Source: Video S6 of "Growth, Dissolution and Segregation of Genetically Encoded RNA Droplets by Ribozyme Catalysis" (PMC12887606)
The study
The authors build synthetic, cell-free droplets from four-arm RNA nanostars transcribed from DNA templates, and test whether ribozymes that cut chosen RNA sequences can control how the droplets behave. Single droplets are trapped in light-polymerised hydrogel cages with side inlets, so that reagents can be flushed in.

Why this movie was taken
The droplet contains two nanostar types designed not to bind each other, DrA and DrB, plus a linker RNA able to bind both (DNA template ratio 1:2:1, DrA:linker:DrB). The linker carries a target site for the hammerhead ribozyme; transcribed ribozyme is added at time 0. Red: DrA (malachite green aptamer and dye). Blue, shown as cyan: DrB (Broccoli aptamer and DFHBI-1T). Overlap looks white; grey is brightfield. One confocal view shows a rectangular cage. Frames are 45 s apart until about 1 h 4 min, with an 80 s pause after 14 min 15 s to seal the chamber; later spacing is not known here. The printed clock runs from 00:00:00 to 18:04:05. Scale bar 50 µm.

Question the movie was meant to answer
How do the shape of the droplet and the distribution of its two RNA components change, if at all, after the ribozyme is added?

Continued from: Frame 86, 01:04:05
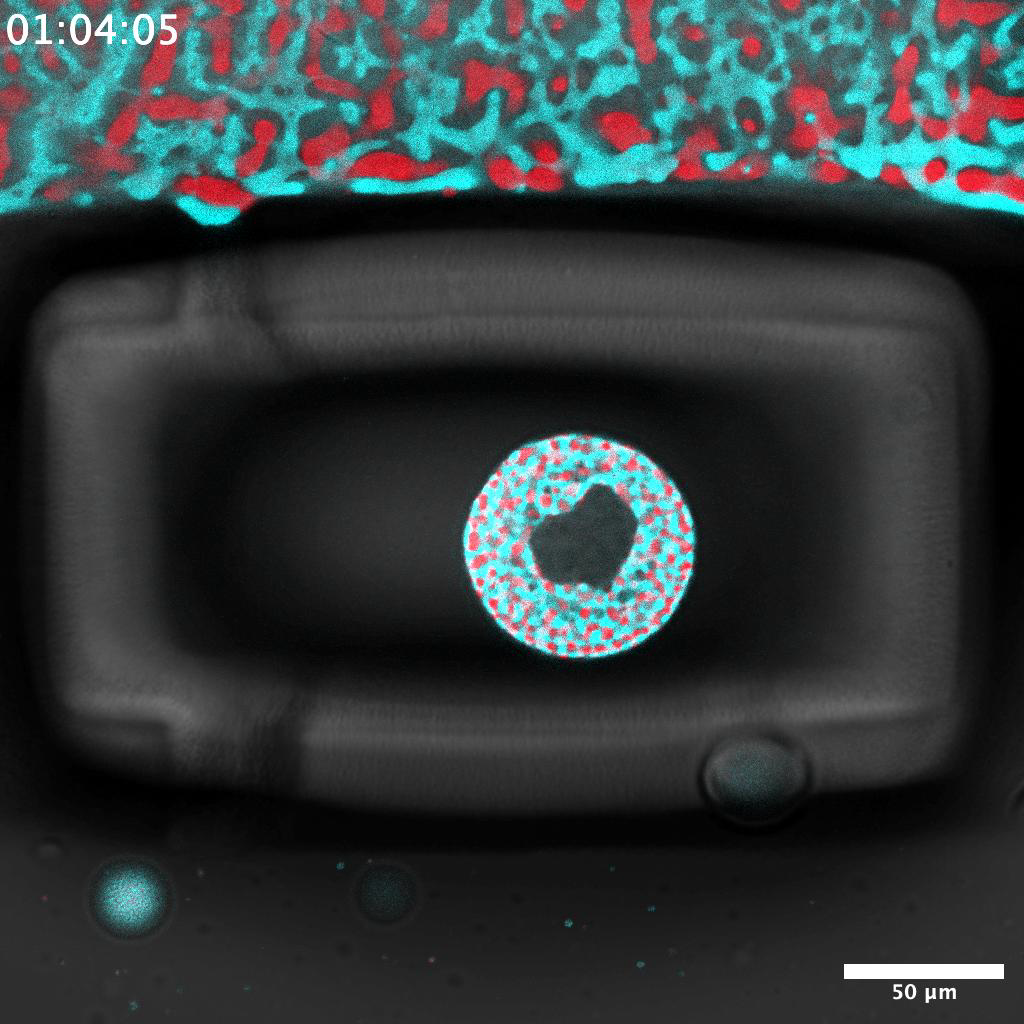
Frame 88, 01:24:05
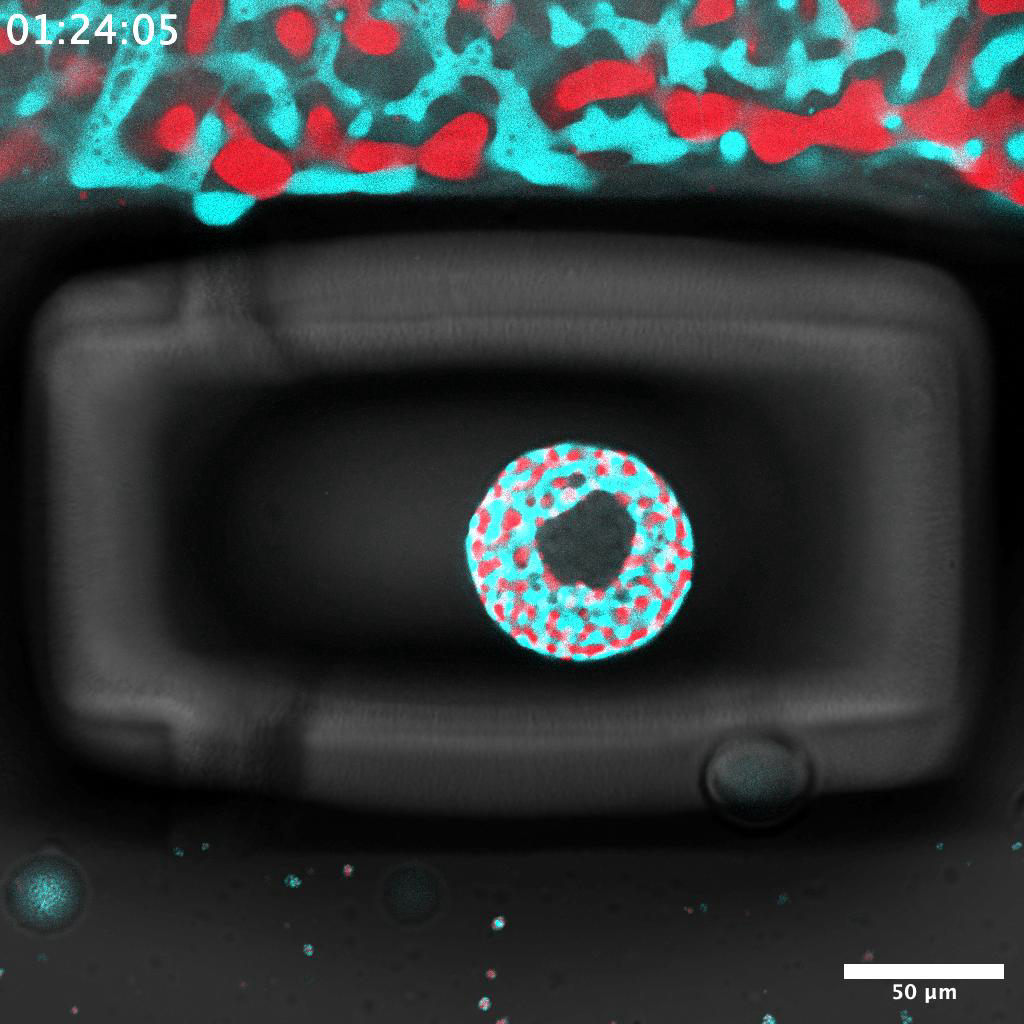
With few bridges apparently left, DrA and DrB in the outside body behave as two immiscible liquids that also pull away from solvent. DrA blobs that were separate at about 74 min have joined by 84 min into a lobed stretch some 70 µm long, and DrB struts thicken, with one piece rounded into a bead. Many DrA bodies now lie beside dim gaps, suggesting that adhesion to DrB is weak. Small round voids inside the DrB struts are probably solvent trapped during coalescence. RNA also retreats from part of the old edge, leaving a faint Broccoli haze that could be dilute or out-of-focus DrB.

The trapped droplet follows more slowly: its domains reach about 3–6 µm and its outline becomes slightly bumpy, as separate domains begin to shape the surface. Its diameter falls to about 70 µm and its cavity to about 31 µm, consistent with slow relaxation by interfacial tension, although two small gaps beside the cavity enlarge and join. The small drifting droplet may be starting to mottle, but it is poorly focused.

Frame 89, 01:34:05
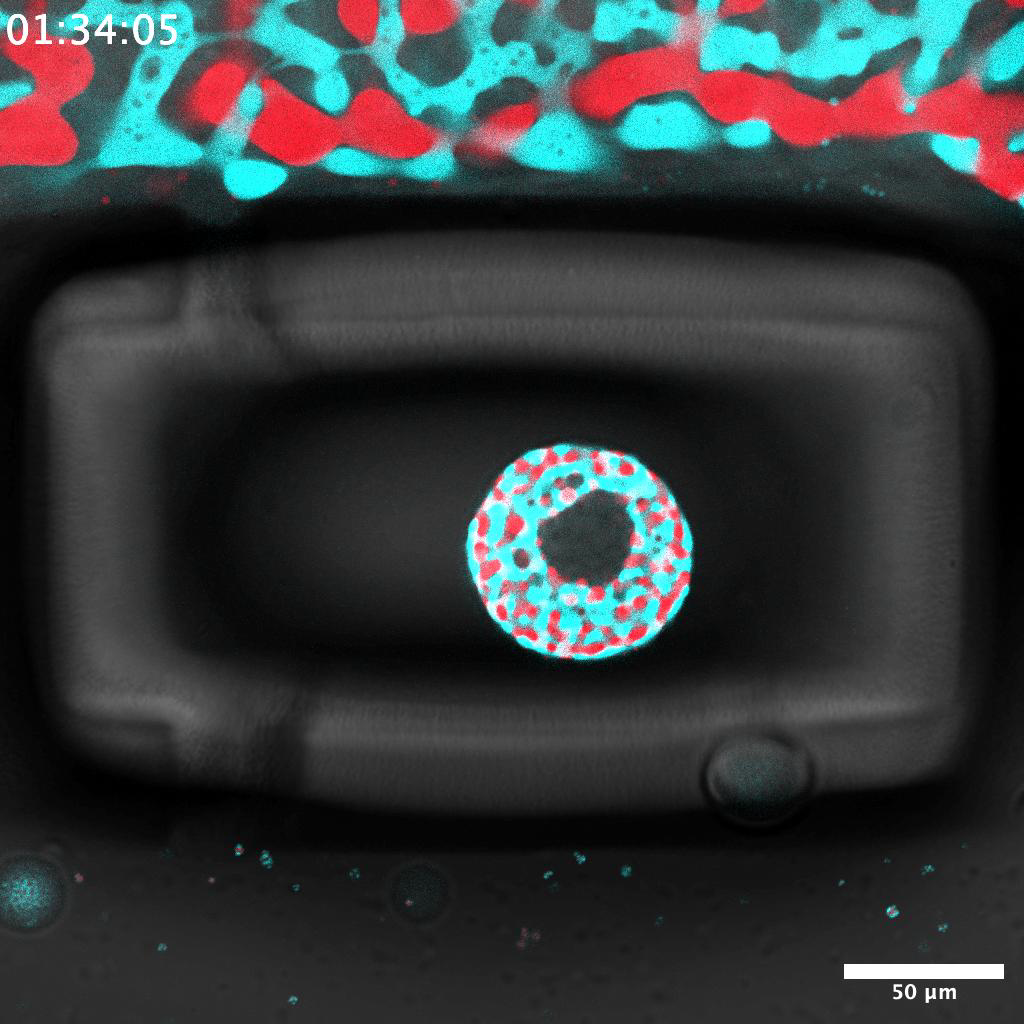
Surface tension is now reshaping DrA and DrB in the outside body as two separate liquids, joining one and breaking up the other along the edge. The isolated DrA body joins the neighbouring lobed stretch, making a continuous ribbon about 140 µm long in this plane, and three DrA blobs farther left join into one body. The flat DrB strip beneath those blobs breaks into rounded pieces, while a branched DrB strut beside the ribbon becomes a smooth lens about 28 µm wide. Capillary break-up of thin strands would explain this, although RNA moving into or out of focus also contributes, as with the large DrA body at the far left. Many DrB pieces stay seated against DrA with curved contacts, which suggests partial wetting; my "weak adhesion" should therefore not be read as none.

The trapped droplet barely changes: it stays about 70 µm across with a 30 µm cavity. Its domains coarsen slightly, and a small gap, probably solvent, becomes distinct left of the cavity, so its slower rearrangement continues.

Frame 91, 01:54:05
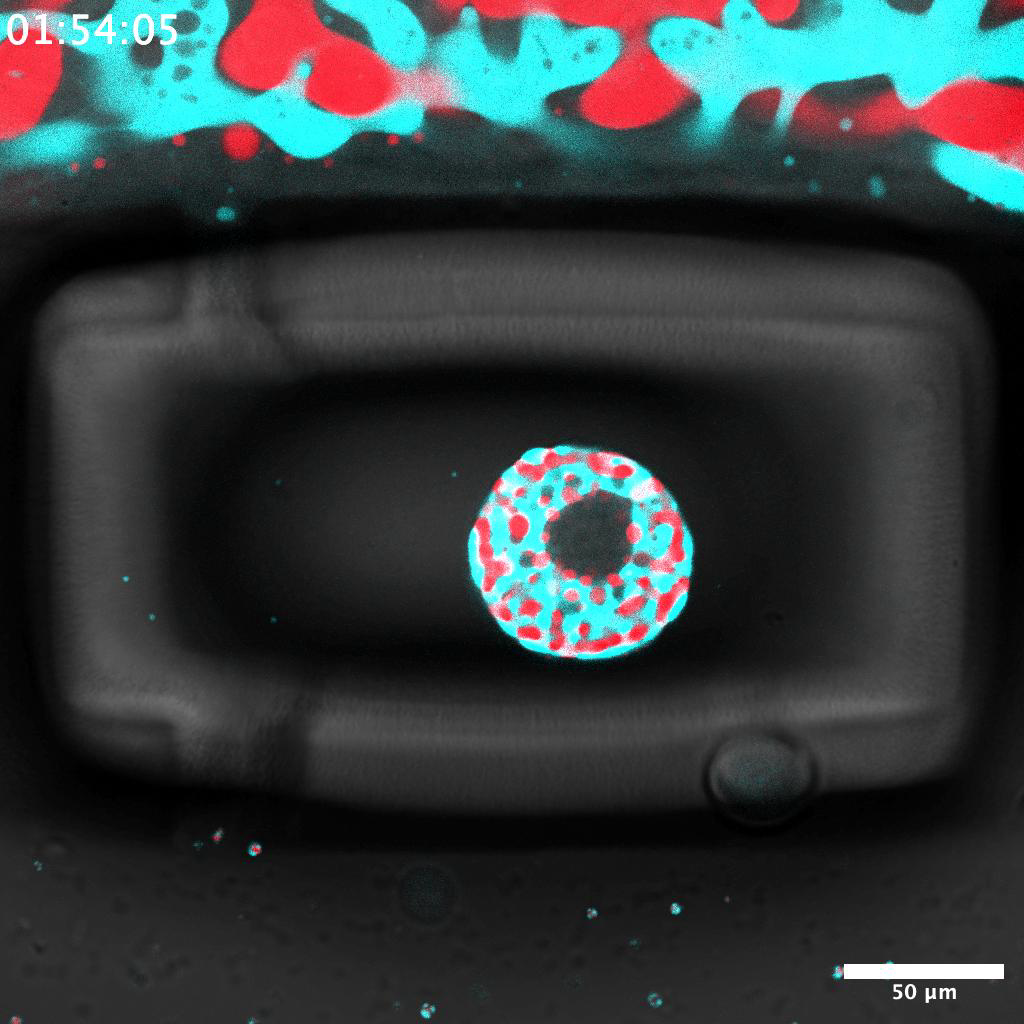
DrA and DrB in the outside body are gathering into fewer, bulkier liquid domains, with separate pieces of the same type joining. The long DrA ribbon narrows by about 1 h 44 min. By 1 h 54 min, one portion is a compact body about 30 µm wide, separated from the sharp DrA body farther along by a blurred stretch, so the ribbon was transient, although some of it may have left focus. DrB struts merge into broad sheets, and the DrB lens loses its separate outline, probably absorbed.

Small droplets of apparently pure DrA or pure DrB now dot the solution beside this body. They may be remnants of broken strands or newly condensed RNA; either way, each type can form droplets alone, as expected without an intact linker.

The trapped droplet stays about 70 µm across, but its cavity rounds and shrinks from about 30 to 26–27 µm, consistent with RNA flowing inward under interfacial tension. DrA domains enlarge, some stretching 10–15 µm along the outer rim, while DrA beads line the cavity. Its two RNAs still adhere.

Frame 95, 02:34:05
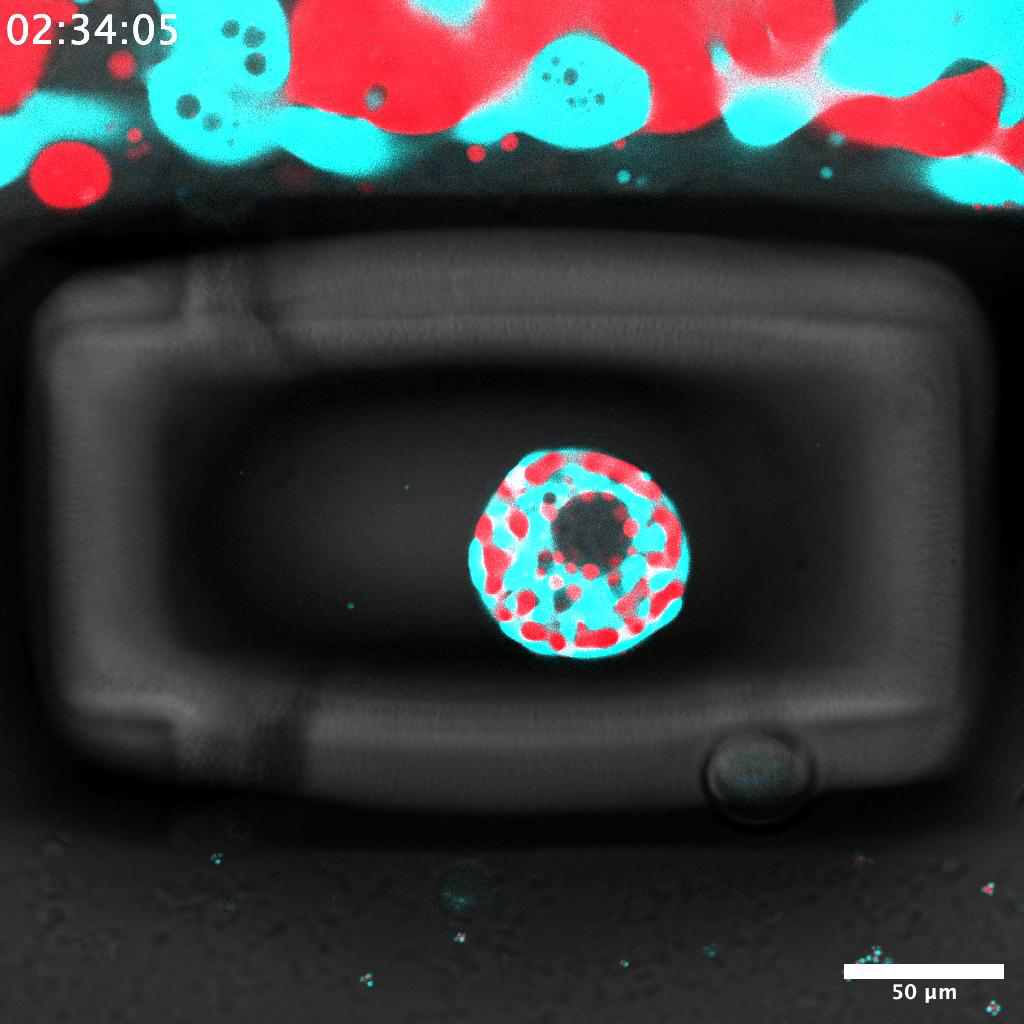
DrA and DrB keep coarsening as separate liquids that still touch. In the outside body, DrA masses on either side of a DrB lobe join behind it by about 2 h 24 min, giving a stretch some 130 µm long in this plane, while the lobe rounds to about 38 µm wide. The many small voids within DrB give way to fewer, larger ones, so trapped solvent probably merges or exchanges too. A round, apparently pure DrA droplet about 25 µm across sharpens from a blur, so it entered focus rather than grew there.

Near the inlet, a small DrA droplet and a DrB droplet stay joined but unmixed for about 20 min, until they leave view. This is direct support for partial wetting, perhaps through residual linker or weak nonspecific contacts.

The trapped droplet shrinks slightly, to 66–69 µm, and its cavity to about 24 µm. DrA fuses into arcs up to about 20 µm long just inside a DrB-rich rim and remains as beads around the cavity, leaving the wall between richer in DrB. Small gaps open below the cavity, so solvent is being redistributed as well as expelled.

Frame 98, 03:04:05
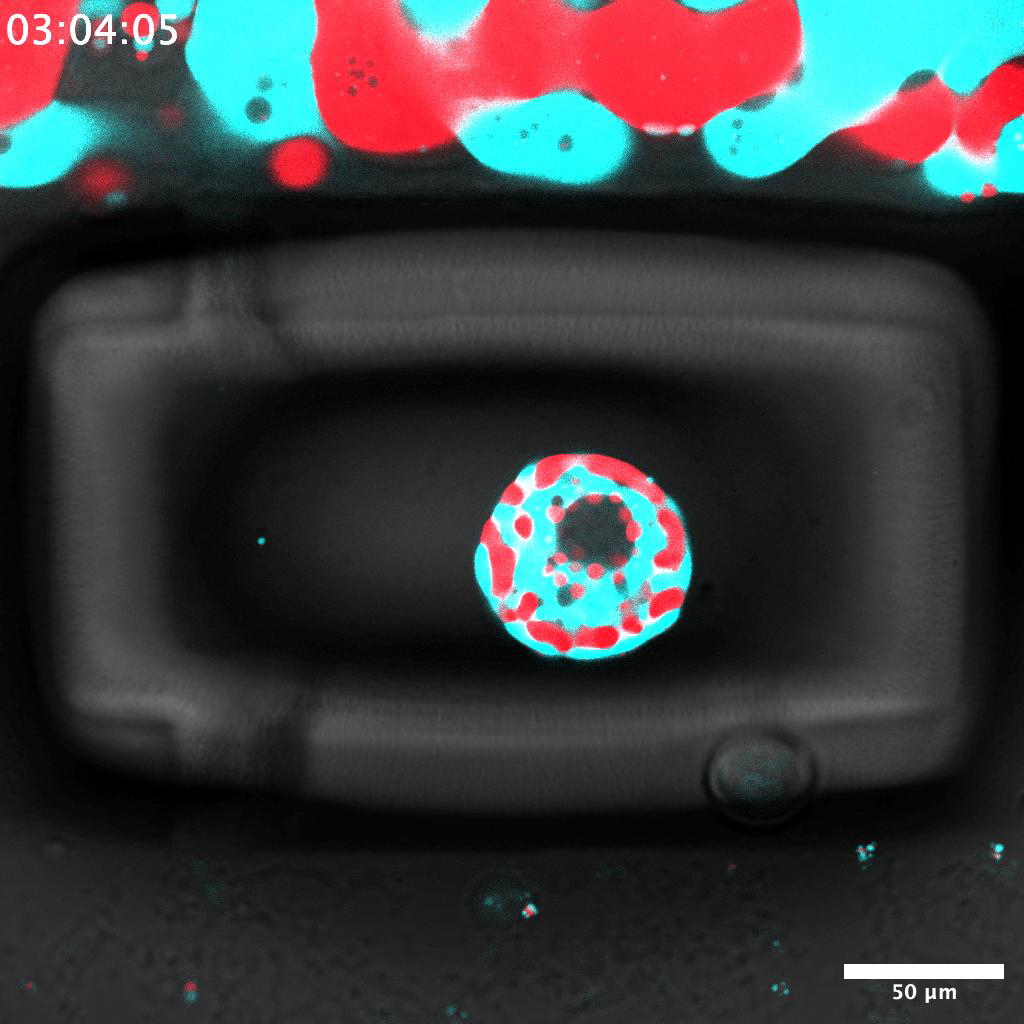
DrA and DrB keep gathering with their own kind, but the trapped droplet now changes its internal pattern much more than its size. It stays about 65–68 µm across with a cavity near 24 µm. Peripheral DrA pieces join, so the longest arc now spans roughly 35 µm and seems to touch solution where the DrB rim has opened. As in the outside body, the DrB rim is therefore not a stable coat. Some small gaps beside the cavity close, and the outline looks slightly smoother, consistent with capillary flow of still-liquid RNA.

In the outside body, the rounded DrB lobe joins its neighbouring DrB wedge by about 2 h 44 min, widening to about 52 µm against a continuous DrA mass. Another DrB patch gains a clear neck to the large DrB sheet. A DrB strip pinches into a drop and then vanishes, while a DrA droplet sharpens, then appears smaller; both probably also move through focus. Small paired clusters near the cage stay joined but unmixed, supporting partial wetting.

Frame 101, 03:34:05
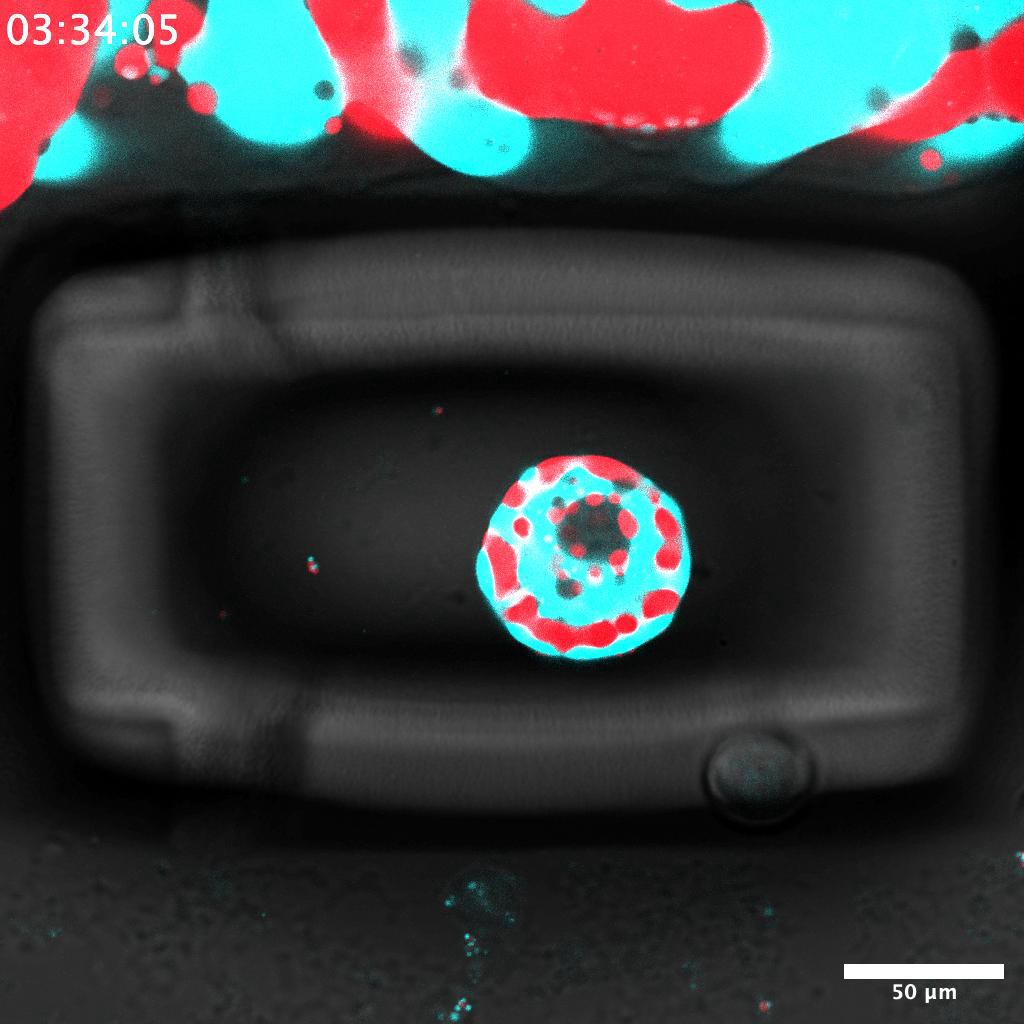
DrA and DrB keep exchanging neighbours as two liquids, and in the outside body a DrB connection now divides DrA. The rounded DrB lobe narrows from about 52 to 38 µm and, by 3 h 34 min, connects to DrB behind it through a bridge that appears gradually after about 3 h 14 min. The DrA stretch is thereby split in this plane. The pale overlap beside the bridge suggests that DrA and DrB are stacked in depth, so DrA may still connect above or below. The larger DrA portion, about 90–95 µm wide, presents a smooth convex edge to solution, with tiny DrB-containing droplets along it.

The trapped droplet stays about 67 µm across, while its cavity shrinks slightly, to about 22–23 µm. Its lower DrA pieces fuse into a bumpy arc about 35 µm long, whereas the upper arc shortens as a small gap opens at its end. Fewer, larger DrA beads line the cavity, and the DrB wall clears of fine specks, so slow coarsening continues by merging, perhaps with molecular exchange.

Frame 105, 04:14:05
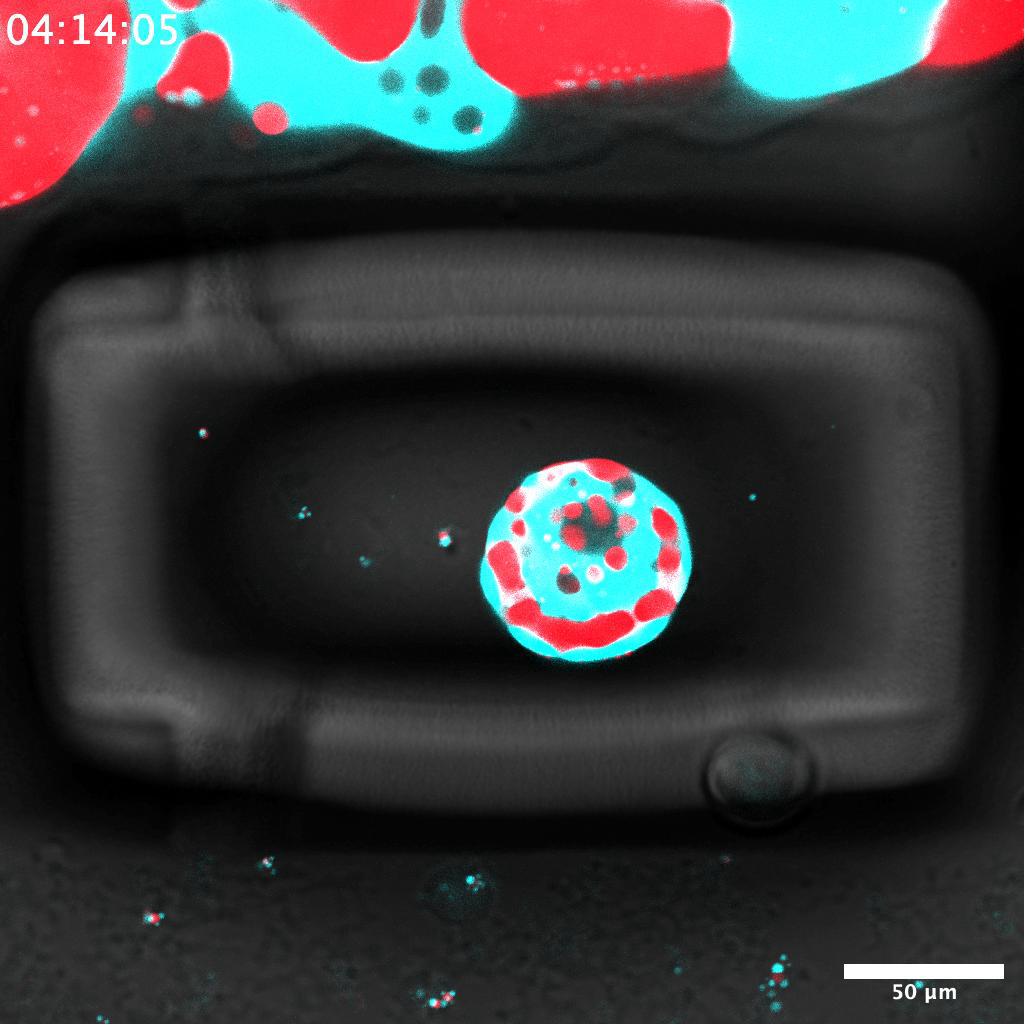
DrA and DrB in the outside body are still joining like with like and smoothing their edges. The DrB bridge widens, and by about 3 h 54 min two DrB lobes merge in front of the DrA between them. This DrA loses its contact with solution in this plane and becomes a rounded mass facing DrB. The pale overlap beside the bridge clears, consistent with stacked RNA moving out of the optical section. Further along, the edge retreats 10–20 µm from the cage and flattens, as expected if interfacial tension draws protrusions back. Round voids up to about 10 µm wide become distinct in DrB only by 4 h 14 min; they are probably trapped solvent merging or entering focus.

The trapped droplet stays about 66 µm across. Its lower DrA arc smooths and lengthens to about 40 µm, while the upper arc becomes partly overlapped by DrB. DrA beads bulge into the cavity, narrowing its open space to roughly 20 µm; the blurred ones probably lie at other depths. A solvent gap beside the upper arc persists, so coarsening remains incomplete.

